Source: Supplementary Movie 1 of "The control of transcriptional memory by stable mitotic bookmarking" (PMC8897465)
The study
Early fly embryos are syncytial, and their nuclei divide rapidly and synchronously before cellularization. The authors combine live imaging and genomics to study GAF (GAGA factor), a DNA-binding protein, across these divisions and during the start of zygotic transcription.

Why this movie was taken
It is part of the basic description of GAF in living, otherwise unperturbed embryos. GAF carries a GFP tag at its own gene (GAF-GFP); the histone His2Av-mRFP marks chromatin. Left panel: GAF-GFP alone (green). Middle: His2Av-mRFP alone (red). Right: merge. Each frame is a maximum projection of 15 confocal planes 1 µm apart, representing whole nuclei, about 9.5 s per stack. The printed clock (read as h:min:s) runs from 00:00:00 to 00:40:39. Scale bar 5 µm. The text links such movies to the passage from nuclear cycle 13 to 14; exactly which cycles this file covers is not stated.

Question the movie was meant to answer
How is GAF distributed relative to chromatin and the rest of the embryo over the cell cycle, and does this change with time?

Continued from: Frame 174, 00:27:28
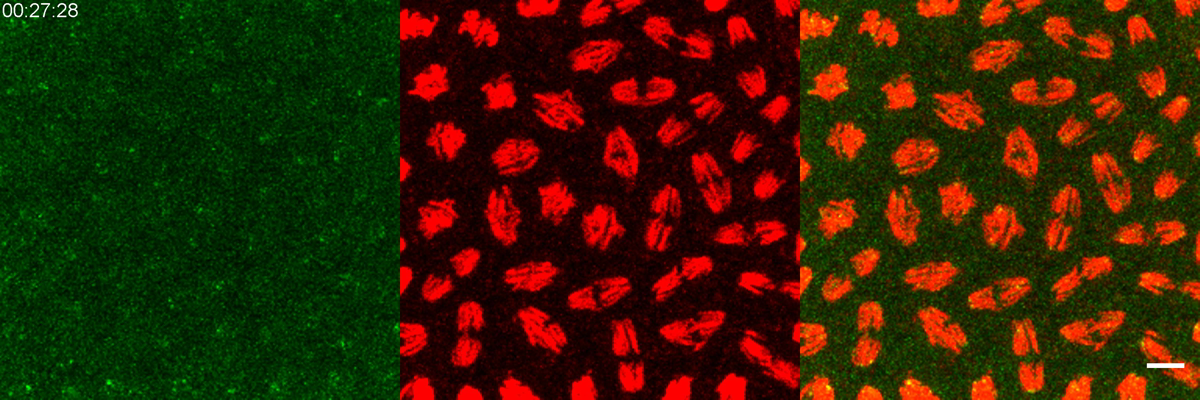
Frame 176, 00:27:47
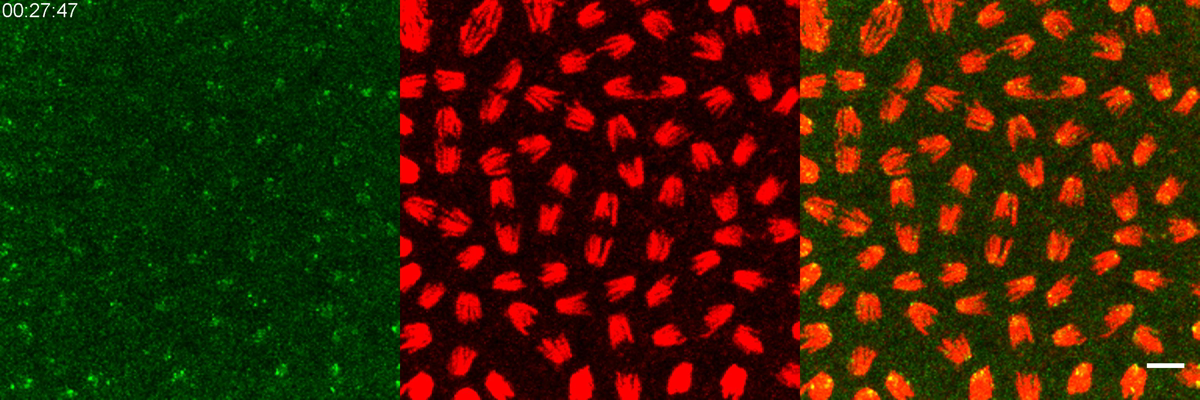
The anaphase wave has nearly finished crossing the field, and GAF is starting to return to chromosomes behind it. The late-side chromosomes, still compact at 27:28, stretch into lenses by 27:38, and most have split by 27:47; only the farthest corner is still opening. Each spindle thus completes its initial separation in about 20 s, so the wave reflects delayed triggering rather than slower segregation.

GAF foci brighten and multiply modestly, mostly at poleward, centromere-leading fronts. They are strongest where sisters separated first and faint or absent where they have just split. This gradient suggests that GAF recovery follows each spindle's own mitotic exit by tens of seconds, probably through locally falling Cdk1 activity or rising phosphatase activity, neither imaged. Arms remain largely bare.

One pair, its sets about 7–8 µm apart, is still joined by a thin chromatin strand, probably a long arm with unresolved sister links; whether it clears remains to be seen.

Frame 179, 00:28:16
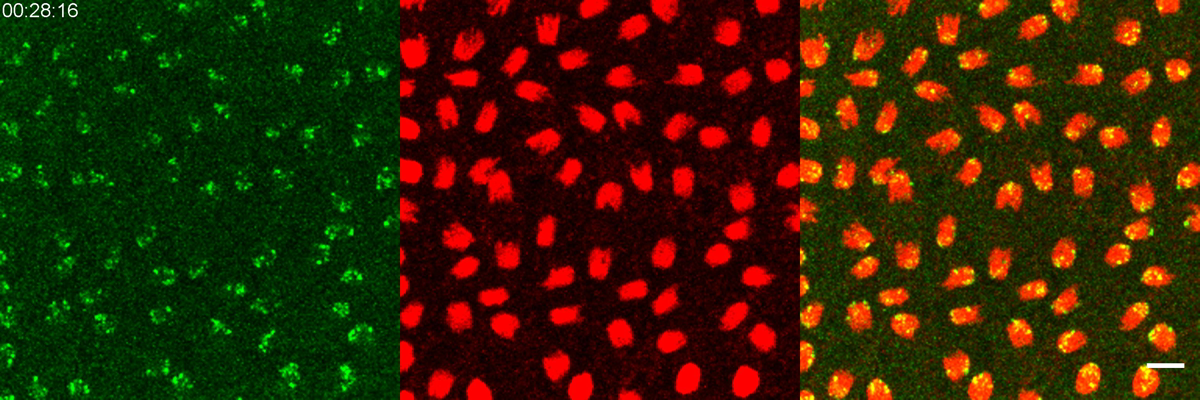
The chromosomes are passing from late anaphase into telophase, and GAF is rapidly reloading onto them in their third observed mitotic exit. Between 27:57 and 28:16 each set goes from a few faint specks to several bright foci, without nuclear swelling or GAF haze between them. This again fits direct capture from the cytoplasm better than bulk import, though the envelope is not imaged. Foci favour poleward, centromere-side faces, while some early-side masses show them across much of their projected outline, perhaps because those are viewed nearly end-on.

The anaphase wave persists as a maturity gradient: early-side sets are smooth, rounded masses about 4 µm across, whereas late-side sets still have ragged arms and fewer, weaker foci. Those late sets nonetheless gain GAF before their arms fully retract, so complete compaction is not required. This strengthens the link to local mitotic exit.

The strand joining the stretched pair thins and is practically gone by 28:16, leaving short tails, so it was a slowly resolving arm rather than a lasting bridge.

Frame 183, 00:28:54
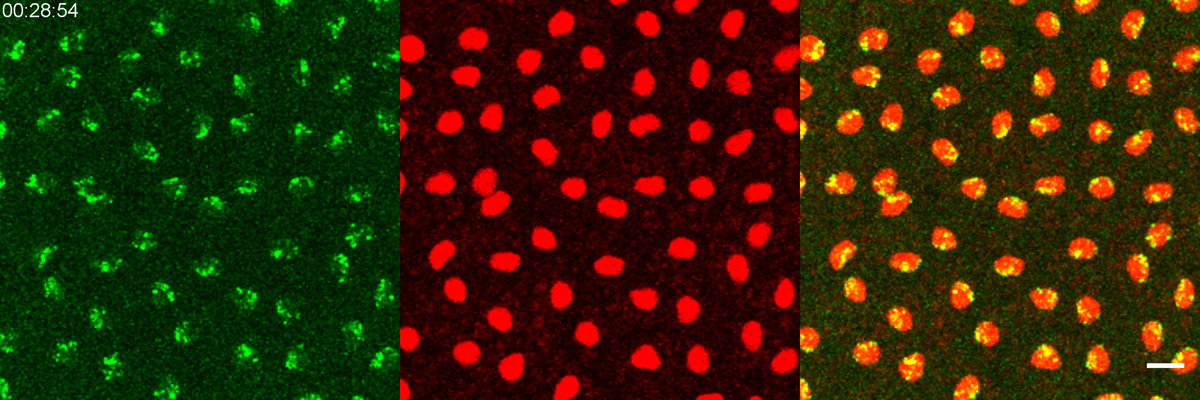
The chromosomes are completing telophase, and GAF keeps loading onto their centromere-side chromatin while they remain tightly packed. On the late side, His2Av still shows frayed arms at 28:25. These shorten over the next 10–20 s, and by 28:54 nearly every set is a smooth, dense oval about 3–4 µm long, so the wave's maturity gradient can no longer be read from chromosome shape.

GAF foci brighten and crowd into arcs or clusters on one face of many masses, leaving much of the rest nearly bare. Arm retraction may pack some foci together, but the brightening again favours added binding. A faint signal beyond the foci in a few masses could be early weak binding or import.

There is no clear swelling about two minutes after anaphase on the early side, perhaps slightly later than last cycle, although saturated His2Av could hide initial loosening. Two neighbouring sets touch in projection with their GAF-rich faces together and arms pointing away, so they probably come from adjacent spindles rather than being sisters.

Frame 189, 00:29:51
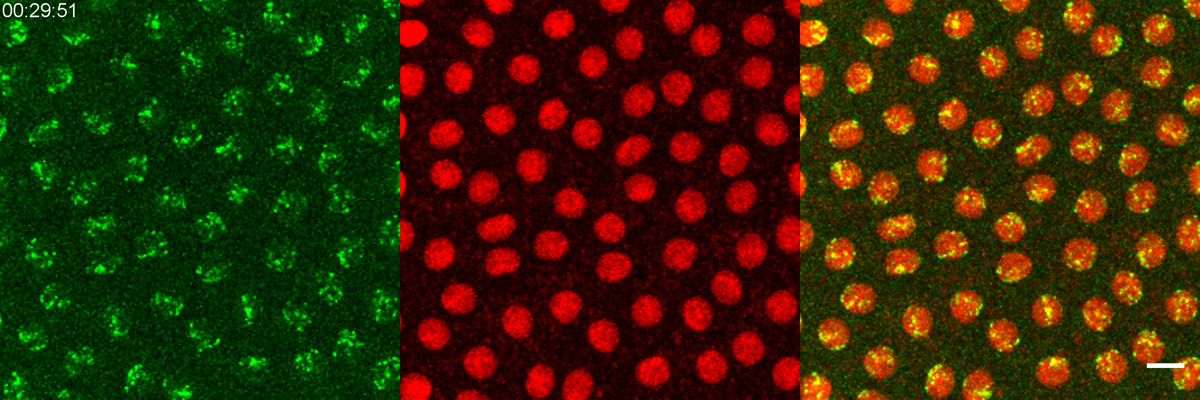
The nuclei are leaving telophase and entering interphase of probable cycle 14, with GAF-bound chromatin unfolding as they swell. His2Av begins to pale and mottle around 29:03–29:13 on one side of the field, and most nuclei follow by 29:32. Dense ovals about 3.4 µm across become rounder nuclei of roughly 4 µm, as expected if sealed envelopes are importing protein (not imaged). The late side loosens only about 15 s after the early side, although its sisters parted some 40 s later, so slower nuclei partly catch up during mitotic exit. Averaged over the field, chromatin is half loosened just under two minutes after anaphase onset, only about 10 s later than in the two earlier divisions. The pace of mitotic exit has therefore hardly changed while interphase has lengthened. A few nuclei at the opposite corner remain brighter even at 29:51.

GAF arcs spread into finer, individually dimmer foci, often along the rim and still one-sided in many nuclei. Redistribution of loaded sites probably dominates over new binding; no GAF haze fills the nuclei.

The two touching sets draw apart as separate, flattened nuclei, so they did not fuse. Spacing, now roughly 7–8 µm, supports cycle 14.

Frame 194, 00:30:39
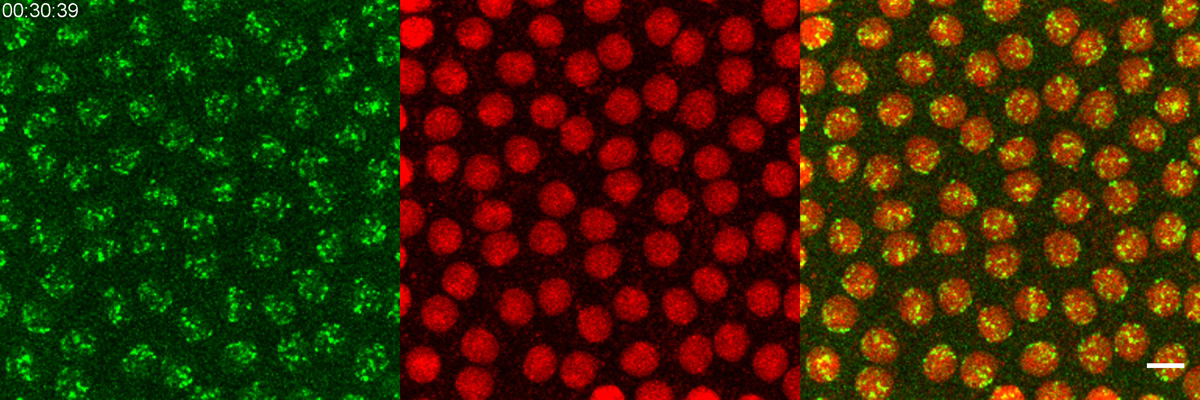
The nuclei are expanding through early interphase 14, carrying GAF-bound chromatin into more open arrangements. They grow gradually from about 4.0 to 4.5 µm, roughly 40% in volume, while His2Av becomes paler and smoother, as expected from decondensation with import. About 3.5 minutes after anaphase onset they are still smaller than cycle 13 nuclei at a similar age, probably because each shares less cytoplasm and imports less material.

GAF foci separate into sharper dots and short strings, many along the rim and still one-sided in several nuclei. They do not dim as the nuclei swell, so continued capture probably offsets dilution; there is no consistent haze between foci.

Most late-side nuclei have caught up, but one at that corner stays His2Av-bright. A few at the opposite, early border are bright too, so delay alone does not explain them; overlap in projection or defective nuclei could.

Nuclei also shift up to 2–3 µm, crowding together slightly. This could be cortical relaxation after mitosis, as reported in other work, or embryo drift.

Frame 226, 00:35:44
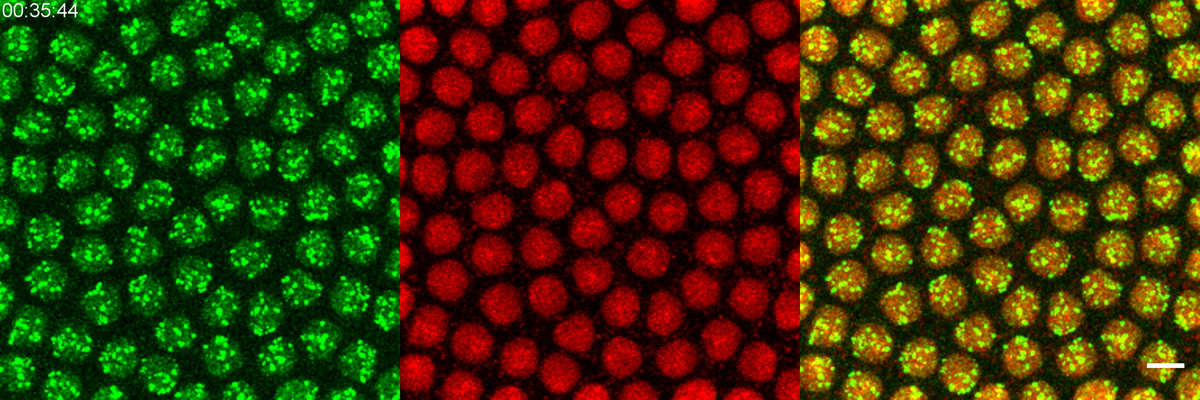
The nuclei are progressing through interphase 14, and GAF now builds up in two nuclear pools: dense foci and a diffuse signal between them. The nuclei swell from about 4.5 to 5.0 µm by 32:24, then stay that size. GAF foci keep brightening and thickening into coarse, partly joined clumps, so GAF accumulation outlasts nuclear growth.

A GAF haze, with many fine specks in it, rises from about 32:00 and is plain by 35:44, while the cytoplasm darkens. At this age, about eight minutes after anaphase, it stands more than twice as far above the cytoplasm as in cycle 13. In other live measurements, nuclear GAF stays low through cycles 10–13 and rises sharply in cycle 14; a limited set of high-affinity sites fills first and other sites load afterwards [PMC12268169]. The haze fits such an overflow and probably combines free GAF with binding at many unresolved sites, possibly including promoters. Unlike the prophase haze, it rises as foci strengthen and His2Av shows no condensation, so mitotic release is unlikely.

The nuclei also settle into a more even array, with most close neighbours moving apart. Cytoskeletal spacing forces probably drive this; permanent loss of sister nuclei is not evident.

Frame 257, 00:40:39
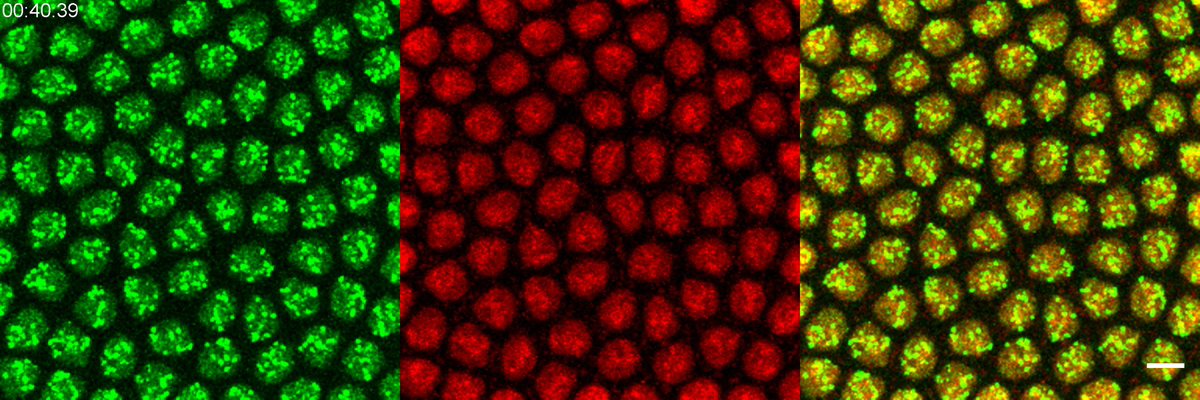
The nuclei stay in interphase and keep enriching GAF, in both the dense clumps and the diffuse pool between them. The clumps brighten gradually and the haze now fills nearly every nucleus against a darker cytoplasm, while nuclear size barely changes. Import therefore probably continues, though new GAF synthesis cannot be excluded.

His2Av becomes gradually patchier, plainly so from about 38:07, and many nuclear outlines turn oval or angular. This is unlikely to be prophase: the clumps persist and no condensed threads appear. At 13–14 minutes after anaphase onset, the nuclei have passed the age at which cycle 13 showed prophase, supporting the prolonged interphase of cycle 14. In other work, heterochromatin matures and nuclei elongate and become lobed during this cycle; either could contribute here. The His2Av patches now coincide with GAF clumps a little more often than chance, which they did not in the preceding mid-interphases. The overlap is only partial, so some GAF-bound chromatin may be compacting, but clumps should not be equated with all compact chromatin.

Over the movie, GAF mostly leaves chromosomes in mitosis, returns from anaphase, and becomes increasingly nuclear in this longer interphase.

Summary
Nuclei of this syncytial embryo share a maternal supply of GAF, which cycles between chromatin and the common cytoplasm. The movie covers three mitoses, probably ending cycles 11, 12 and 13 (anaphase from about 00:40, 10:50 and 26:50), and the start of interphase 14. Narrowing nuclear spacing and lengthening intervals (about 10, then 16 minutes) support these assignments.

In interphase, nuclei swell and GAF gathers into coarse clumps (06:11, 19:13), probably at satellite-rich pericentromeric repeats. A diffuse nuclear pool grows toward prophase while chromatin begins to condense (06:40–07:56, 20:10–23:30). The pool then mixes into the cytoplasm, and the clumps fade with it (08:15–09:12, 24:18–25:15). Few foci remain by metaphase (10:28, 26:41).

GAF is lowest as sisters part and returns within anaphase, first at centromere-leading faces (11:35, 28:16), before nuclei swell. These sites then unfold with decondensing chromatin (13:10, 29:51). In interphase 14 the nuclei settle without dividing again, and both clumps and a diffuse nuclear pool strengthen (35:44–40:39). Changing Cdk1 and phosphatase activity may drive the cycle, but neither was imaged.

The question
The movie answers this clearly for visible distribution and partly for its meaning. GAF occupies discrete chromatin foci in interphase, with much of the nucleus lacking clumps (19:13). During mitosis most GAF becomes cytoplasmic, but a small part stays as foci on chromosomes, clearest at 00:00 and fainter at 10:28 and 26:41; other live imaging also finds GAF retained in small mitotic foci [PMC8079149]. It reloads from anaphase through telophase (00:57–01:54, 11:16–12:04, 27:47–28:54). Over time, distribution shifts: eight minutes after anaphase the diffuse pool stands more than twice as far above the cytoplasm in cycle 14 as in cycle 13, and by 40:39 it fills nearly every nucleus. This fits the sharp rise in nuclear GAF measured in cycle 14 [PMC12268169].

The movie cannot identify the bound sequences, detect weak promoter binding, or show whether retained molecules stay bound or exchange. Transcription was not imaged.

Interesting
1. The clumps begin to empty when the nuclear pool mixes into the cytoplasm, typically within about 10 s of it (08:15–09:12, 24:18–25:15), although chromatin was already condensing. Dilution of free GAF could drain the sites, instead of or alongside mitotic phosphorylation. The timing is fairly certain, although the brightest clumps are clipped; the mechanism is not. FRAP or single-molecule tracking, with a Cdk1 sensor and envelope marker, would test it.

2. GAF reloading follows the anaphase wave, appearing first where sisters separated first (27:47–28:16), without nuclear swelling. In all three mitoses GAF is lowest as sisters part (00:47, 10:57, 27:09). Local mitotic exit may permit direct capture from the cytoplasm. I am confident of the gradient, moderately of the interpretation. Kinase and phosphatase perturbation, phosphosite mutants and a centromere or satellite marker would test it.

3. At anaphase onset, each chromosome mass carries roughly five to eight times more bright focal GAF in the first mitosis than in the next two. Matching at onset makes a stage difference unlikely. More chromatin may share the GAF, or longer mitoses may give it more time to leave: nuclear mixing precedes anaphase by about 2 minutes in the second mitosis and 2.5 in the third. The difference is clear here, but with one embryo and one mitosis per cycle its cause is uncertain. Many embryos, haploids and mitoses of altered length would test it.

